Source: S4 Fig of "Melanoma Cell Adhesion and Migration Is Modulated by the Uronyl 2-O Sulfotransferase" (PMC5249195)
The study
The authors use shRNA to knock down Ust, the uronyl 2-O sulfotransferase that adds a sulfate group to chondroitin/dermatan sulfate chains, in mouse B16V melanoma cells, and test what this does to the cells in culture and in mice.

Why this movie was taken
It shows the knock-down clone B16V shUst(16); a companion movie (S3 Fig) shows control B16V cells under the same conditions. Melanoma cells were detached with trypsin/EDTA and added in serum-free medium to primary C57BL/6 mouse skin fibroblast cultures, grown for 10 days with ascorbate-2-phosphate to deposit a collagen-rich 3D matrix and then serum-starved for 24 h. Single panel, greyscale transmitted light (looks like phase contrast; not stated), no fluorescent marker. The paper does not label which objects are melanoma cells and which belong to the fibroblast layer. Images every 5 min for 2 h (25 frames). No printed clock or scale bar.

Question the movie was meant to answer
How do single Ust knock-down melanoma cells behave on a fibroblast-made matrix over 2 h, in movement, speed and distance covered?

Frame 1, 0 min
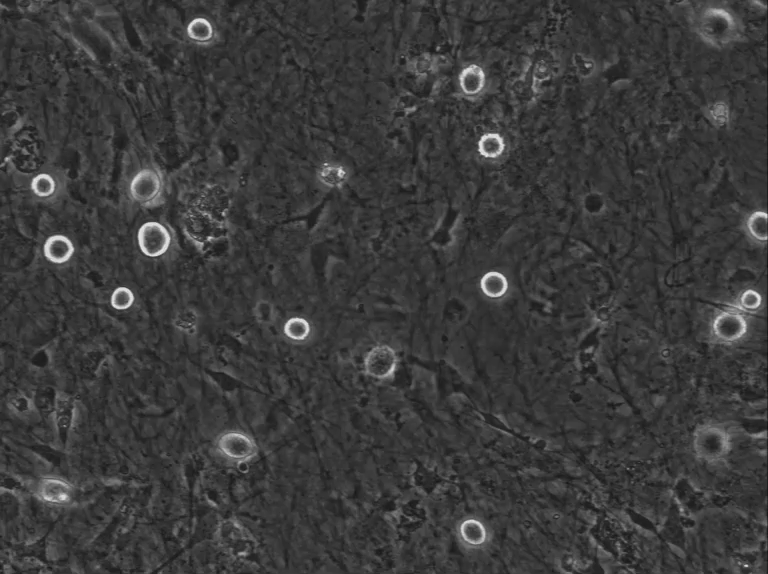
Melanoma cells that make little Ust have been dropped onto a living tissue mimic: dermal fibroblasts and the collagen-rich matrix they deposited over ten days. Melanoma cells normally reattach to such a surface through integrins, with help from surface proteoglycans, then spread and crawl by pushing out actin-driven protrusions, gripping the fibres and contracting their rear. Ust adds 2-O sulfates to uronic acids in chondroitin/dermatan sulfate, and in other systems such sulfation helps these chains bind growth factors and matrix proteins. The experiment asks how losing it affects the movement of single cells.

At the start, the scattered bright-rimmed spheres are probably the melanoma cells, still rounded after trypsin cut their adhesions; the strong phase halo means they stand tall above the layer. They are not all in the same state: one sphere has a scalloped edge, suggesting cortical blebbing, while a cell beside a granular patch has a thin skirt that may be early spreading, although it could belong to a fibroblast underneath. Below them the fibroblast layer appears as dark, elongated bodies among fine, criss-crossing strands, and the granular patches may be degenerating or vacuolated cells. A single frame cannot show whether any sphere is attached or moving.

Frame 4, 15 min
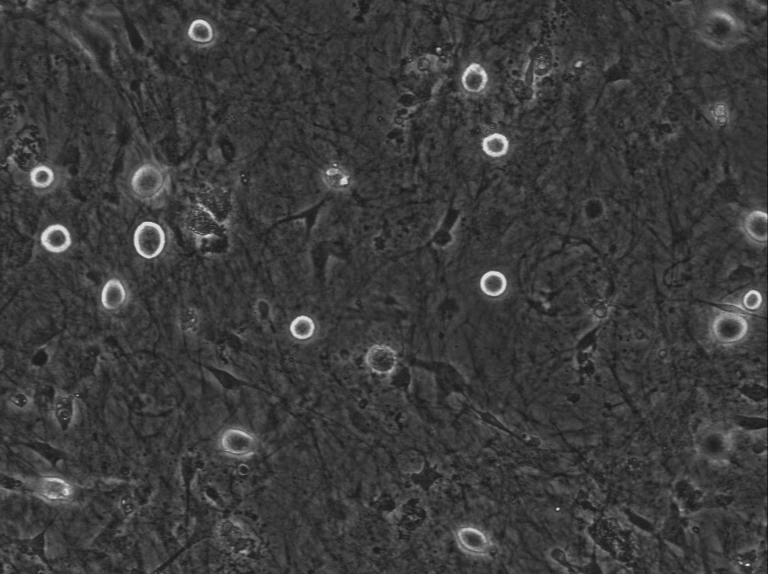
The melanoma cells are starting to deform and shift individually, but none has clearly flattened into a spread, crawling shape. The small cell below the left-hand pair elongates from a sphere into an egg while moving about a third of its diameter, and two others near that edge shift by less than half a diameter. The left of the two central spheres edges along by about a quarter of a diameter, while the right one stays put. Because the fibroblasts beneath hold their positions, neither stage drift nor a common flow explains this. Actomyosin remodelling the cortex against weak, local adhesions is a likely cause, although loosely held cells could also be nudged by the layer.

The scalloped cell smooths to a slightly angular outline, consistent with its blebs retracting, and the lowest sphere becomes a slanted oval. The skirted cell's rim dims, perhaps as it flattens, but a focus change could look the same. The granular patch beside it opens a bright cleft, so it is still rearranging. Without the control, none of this can be assigned to Ust loss.

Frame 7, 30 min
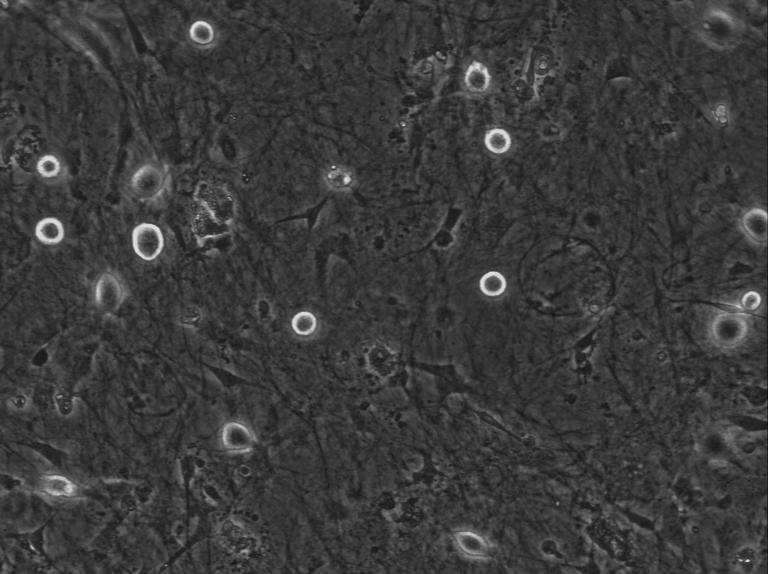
At least one melanoma cell now appears to be moving from rounding to spreading, and it travels as it does so. The egg-shaped cell below the left-hand pair lengthens steadily, its halo fades and a thin, angular skirt appears around it, as expected if integrin adhesions hold and actin pushes the edge outward. Its centre keeps going the same way and is now about three quarters of a diameter from its start, so spreading and displacement can occur together. Its neighbours stay bright, so a general focus shift is unlikely. The lowest cell tapers at both ends and another becomes teardrop-shaped, suggesting localized anchorage.

The round cells move independently. The uppermost of the left group shifts by about half a diameter while the sphere below it drifts the opposite way sideways, reaching about three quarters of a diameter from its start; the right central sphere stays put. The scalloped cell roughens its rim again at 20 min before smoothing, so its blebbing is intermittent.

The granular round cell beside a dark fibroblast loses its bright rim within five minutes, leaving a low, ragged patch; this abrupt change fits collapse or lysis better than orderly spreading, though rapid flattening remains possible. The other granular patch becomes more sharply bounded, perhaps as a degenerating cell contracts.

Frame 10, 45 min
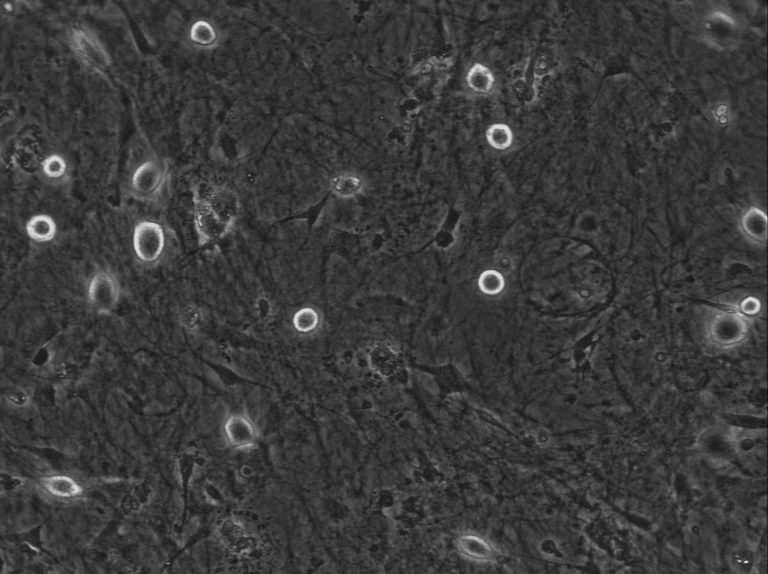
Some melanoma cells are adding small steps into real displacement, while others only remodel their shape, as expected if early adhesions differ between cells and actomyosin tension pulls between the points that hold. The egg-shaped cell keeps its thin skirt and shifts by another quarter of a diameter the same way, and it and the larger round cell at the left edge now lie about one diameter from where they began. The teardrop-shaped cell becomes polygonal above a bright basal foot, the cell at the right edge draws into a point, and the cell just above the formerly scalloped one becomes angular.

The two rounded cells on the left move in opposite directions, the left central sphere drifts about a fifth of a diameter and the right one barely moves, so displacement remains individual.

A bright granular body at the tip of the forked fibroblast draws into a smooth oval between 35 and 40 min, probably by rounding its cortex. The granular round cell that lost its rim earlier is a different cell and stays low and ragged, which is compatible with lysis or lasting flattening. The granular patch closes, reopens and closes its cleft, suggesting contractile activity rather than simple degeneration. A small granular body farther down disperses abruptly after 35 min, perhaps by collapse.

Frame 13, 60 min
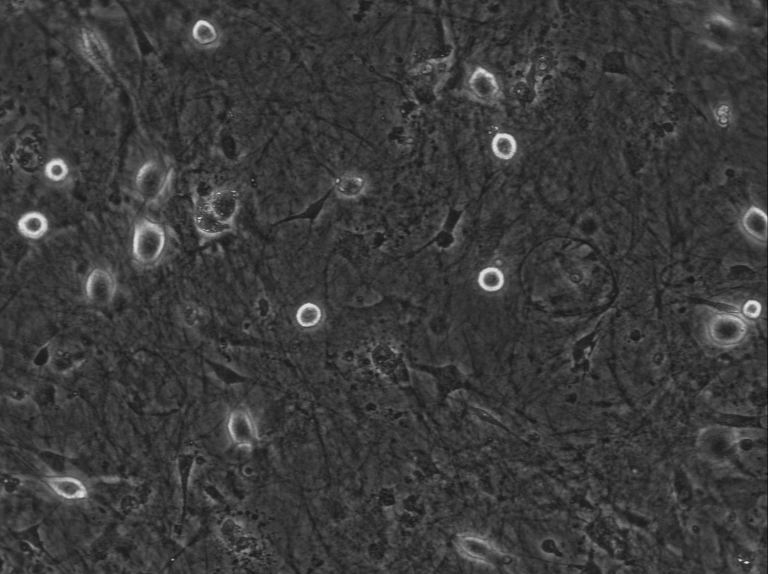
More melanoma cells seem to be starting to spread, although contact area and distance are gained by different cells. The cell just above the formerly scalloped one broadens into a polygon with a thin margin and a dimmer halo, mainly from 55 min. The large cell of the left-hand pair gains a similar skirt and loses some of its halo, and the lowest cell also dims. Nearby spheres remain bright, so these cells are probably flattening as actin protrusions engage new adhesions.

The egg-shaped cell loses the bright spot at its lower tip and moves slightly farther along its earlier course, perhaps releasing an adhesion at that tip. The larger round cell at the left edge continues outward to about 1.3 diameters from its start. Cells that are still round move no more than about a third of a diameter in this interval, in different directions; the formerly scalloped cell reverses its drift and the central spheres shift by about a quarter or less. Weak attachment would allow such movement without active crawling.

The granular patch resolves into two rounded lobes, again suggesting active remodelling. The granules from the dispersed body move toward a nearby dark fibroblast and gather into a compact patch beside it, so rearrangement of a living cell now fits better than collapse.

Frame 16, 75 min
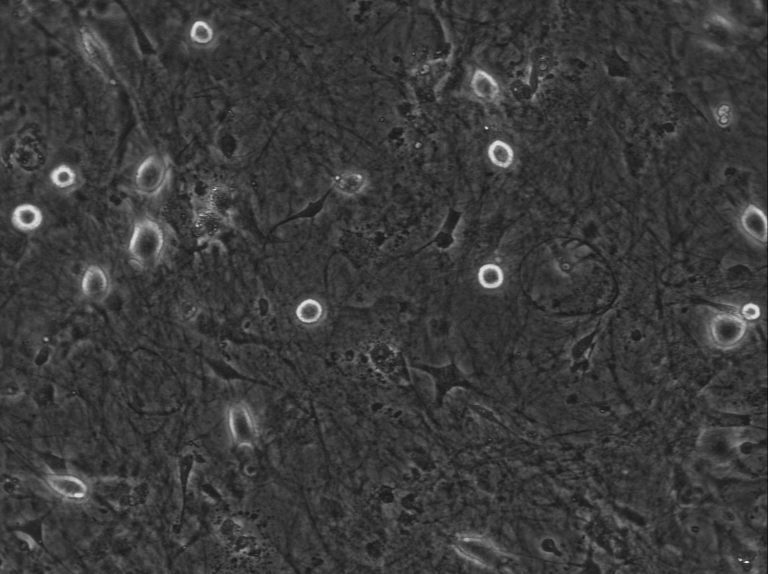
Spreading continues in some melanoma cells and reverses in others, which fits early adhesions that form and fail. The large cell of the left-hand pair broadens above its thin skirt, and the lowest cell loses more of its halo, probably by flattening. The egg-shaped cell instead shortens, narrows toward one end and shifts about a quarter of a diameter farther, probably as contraction outpaces its grip; it is now about 1.4 of its starting diameters from its origin, so partial retraction has not stopped its travel. The cell with the basal foot grows narrower while the foot persists, suggesting it stays anchored there.

The two round cells on the left move only about a third to 0.4 of a diameter in opposing directions, and the formerly scalloped cell elongates and shifts similarly. The central spheres take very small steps, but those of the left one keep the same direction and have carried it almost one diameter in 75 min.

The two-lobed granular patch keeps its outline until 65 min, then within five minutes becomes low and ragged with finger-like lower edges. Its earlier reversals favour respreading, but collapse is possible. The compact patch beside the dark fibroblast gives way to a curved edge at 70 min that then fades, perhaps a transient ruffle, so its compaction was not lasting.

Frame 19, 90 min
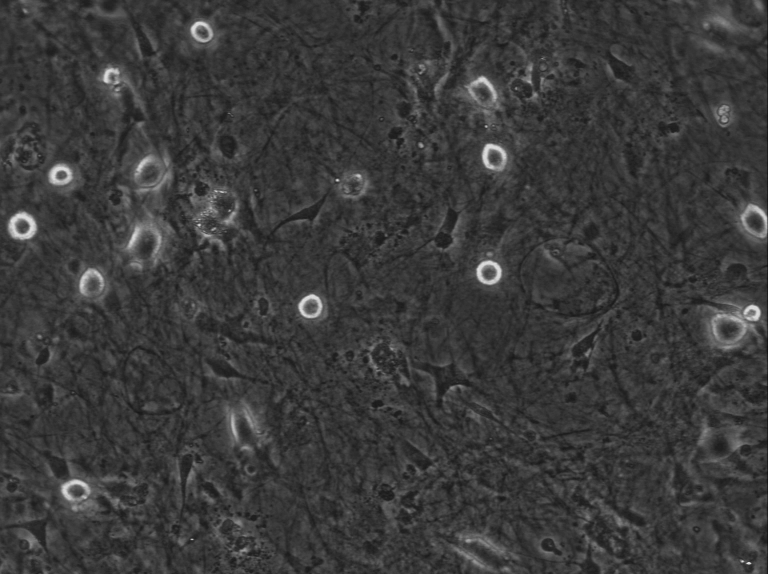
Adhesion is proving reversible: two elongated cells pull in almost completely, while others keep flattening. A tapered melanoma cell at the lower left, beside a dark fibroblast, stays stretched until 85 min, then within five minutes becomes a compact sphere with its strong halo restored. Its grip probably failed at one or both ends, letting cortical actomyosin recoil; the start of division or cell damage could look similar. Near the upper left, a spindle-shaped cell, which may be a fibroblast, likewise collapses in the same five minutes into a small, lobed bright body at the end of its track, leaving a dark mass where its long process met the layer.

The large cell of the left-hand pair becomes more polygonal with a fainter halo, and the cell with the basal foot also dims, suggesting closer contact. The lowest cell stays long and flat. The egg-shaped cell grows rounder and brighter, extending its earlier retraction, and a large skirted cell near the right edge also regains a bright, compact rim.

The larger round cell at the left edge moves about a third of a diameter, while the left central sphere, still round, has now drifted about one diameter from its start. Travel therefore does not require visible flattening. The granular patch regains two rounded lobes by 80 min, blurs, then sharpens again by 90 min, arguing against the collapse suggested earlier.

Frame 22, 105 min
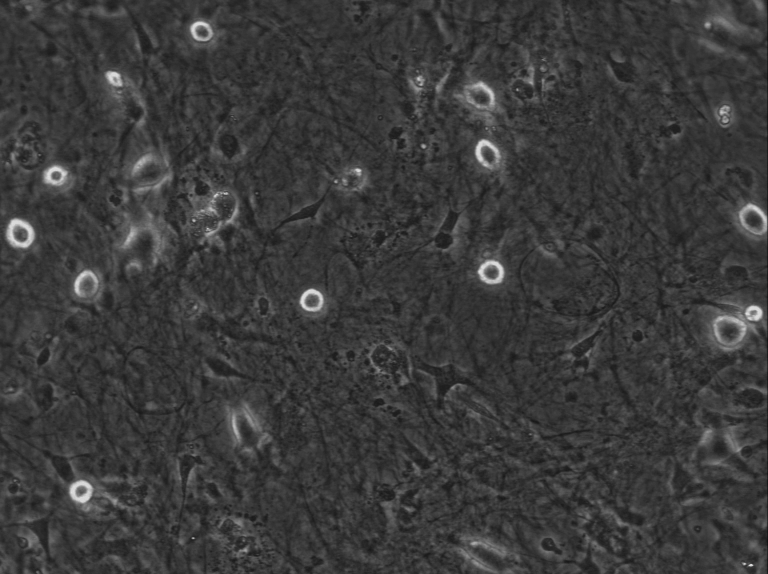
Melanoma cells still turn over their early adhesions, and gaining a foothold in one cell goes with losing it in another. The two broad cells beside the granular patch keep flattening: the lower one's halo fades step by step while its blurred margin persists, and the upper becomes lower and more angular above a sharp basal edge. A pale, broad cell near the lower right draws into a three-cornered shape. Actin-driven spreading on the matrix probably explains this, because round cells nearby stay bright. The cell at the right edge instead blunts its points and becomes nearly oval, as expected if anchored tips let go and cortical tension rounds it up.

The recoiled lower-left cell remains a compact sphere and shows no division, so adhesion failure stays the simpler reading. The collapsed spindle cell has not respread either.

The left central sphere takes its largest step so far, about a fifth of a diameter between 100 and 105 min, adding to a steady drift that now exceeds one diameter; the right one hardly moves in this interval. The larger round cell at the left edge has stopped moving outward and starts to move back along the layer. The granular patch blurs by 100 min, then reforms two crisp lobes, again favouring reversible remodelling.

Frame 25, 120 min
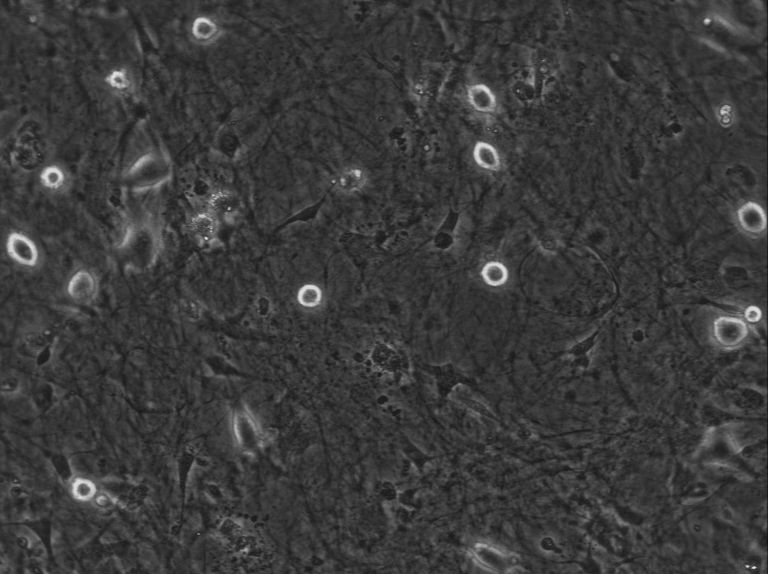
Two hours in, the melanoma cells are still changing both their grip and their position. The clearest mover is the large round cell at the left edge: over 15 minutes it stretches into a pointed lozenge and shifts steadily by about half a diameter, turning back from its earlier outward course. Polarized contraction against new adhesions would explain both. The egg-shaped cell near it loses some of its halo and shows a thin margin, so it is probably flattening again after its earlier retraction. The upper broad cell becomes more triangular as its spreading continues.

The collapsed spindle cell, briefly a compact oval, breaks into a rosette of lobes again by 110 min and remains lobed, consistent with cortical blebbing after detachment or early apoptosis. The recoiled lower-left sphere also becomes speckled and buds at its rim, and a small round body lies beside it by 120 min; blebbing or early damage fits better than division, because the two bodies are so unequal. The granular patch keeps two lobes but loses its bright border after 110 min, again leaving its state uncertain.

The central spheres barely move in this interval, but over the two hours small steps add up: the egg-shaped cell ends nearly two starting diameters from its origin and the left central sphere about 1.4. Travel is therefore slow and confined to some cells. Whether Ust loss causes this requires the control movie.

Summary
Ust-deficient melanoma cells settled onto a living fibroblast layer and spent two hours gaining and losing footholds. Integrin adhesions, actin protrusion and cortical contraction probably compete here: secure grip flattens a cell, and failed grip lets it round up. At 0 min most presumed melanoma cells were bright spheres. By 30 min the egg-shaped cell and the bottom-most cell had elongated. By 75 min the bottom-most cell had lost most of its halo, and the large lower cell of the left-hand pair lost its own between 60 and 120 min while the upper one, already skirted at the start, flattened into a triangle. Other cells reversed: the egg-shaped cell rounded by 90 min and then dimmed again, and a tapered cell near the lower left recoiled to a sphere between 85 and 90 min. In the same five minutes a spindle cell near the upper left, possibly a fibroblast, collapsed and stayed small. Several spheres remained round throughout, so the response was uneven.

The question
The movie answers partly. Individual melanoma cells move slowly, each its own way, and small steps add up. The egg-shaped cell travels fairly directly for nearly two starting diameters, and the left central sphere for about 1.4. The larger round cell at the left edge moves about 1.6 diameters out before turning back to 1.3. The right central sphere ends about half a diameter away, and the formerly scalloped cell wanders and ends near its start. If cells are about 15 µm wide (assumed), the fastest net speeds are near 0.2 µm/min. In the control movie, many more cells flatten into long spindles: the area of bright halo falls by about 60%, against about a quarter here, although slight softening of focus may add to it. Isolated control cells that could be followed moved about 0.1 to 1.1 diameters net, so centre displacement does not clearly differ. One field each, with denser control cells, cannot settle the effect. In smooth muscle cells, losing iduronic acid from these chains reduced directional persistence without abolishing movement [PMC3699603]; that is a related change, not the same one.

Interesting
1. Spreading and travel can separate. The left central sphere drifts steadily while round, the left-hand pair flattens while moving little, yet the egg-shaped cell does both. Weakly adhesive, amoeboid-like movement is possible, as is transport by the layer. Confidence is moderate for the pattern and low for the cause. Tracking cells alongside matrix-bound beads, with integrin or myosin inhibition, would separate these.

2. A large circular outline in the fibroblast layer is faint at the start, sharpens by 30 min and persists, while a small round body with a faint fan-like edge crosses it from one rim to the other between about 30 and 100 min. It covers about three melanoma diameters, more than twice as fast as the fastest tracked melanoma cell. It could be the nucleus or nucleolus of a thin migrating cell, or a carried fragment. I am sure of the crossing, less of the body's identity. Membrane, nuclear and collagen labels would tell.

3. The recoiled lower-left cell stays round without dividing, then buds at its rim and has a small body beside it by 120 min, while the collapsed spindle cell is repeatedly lobed. Reversible detachment and early death may both occur. Confidence is low. Live caspase and adhesion reporters, with longer imaging, would distinguish them.

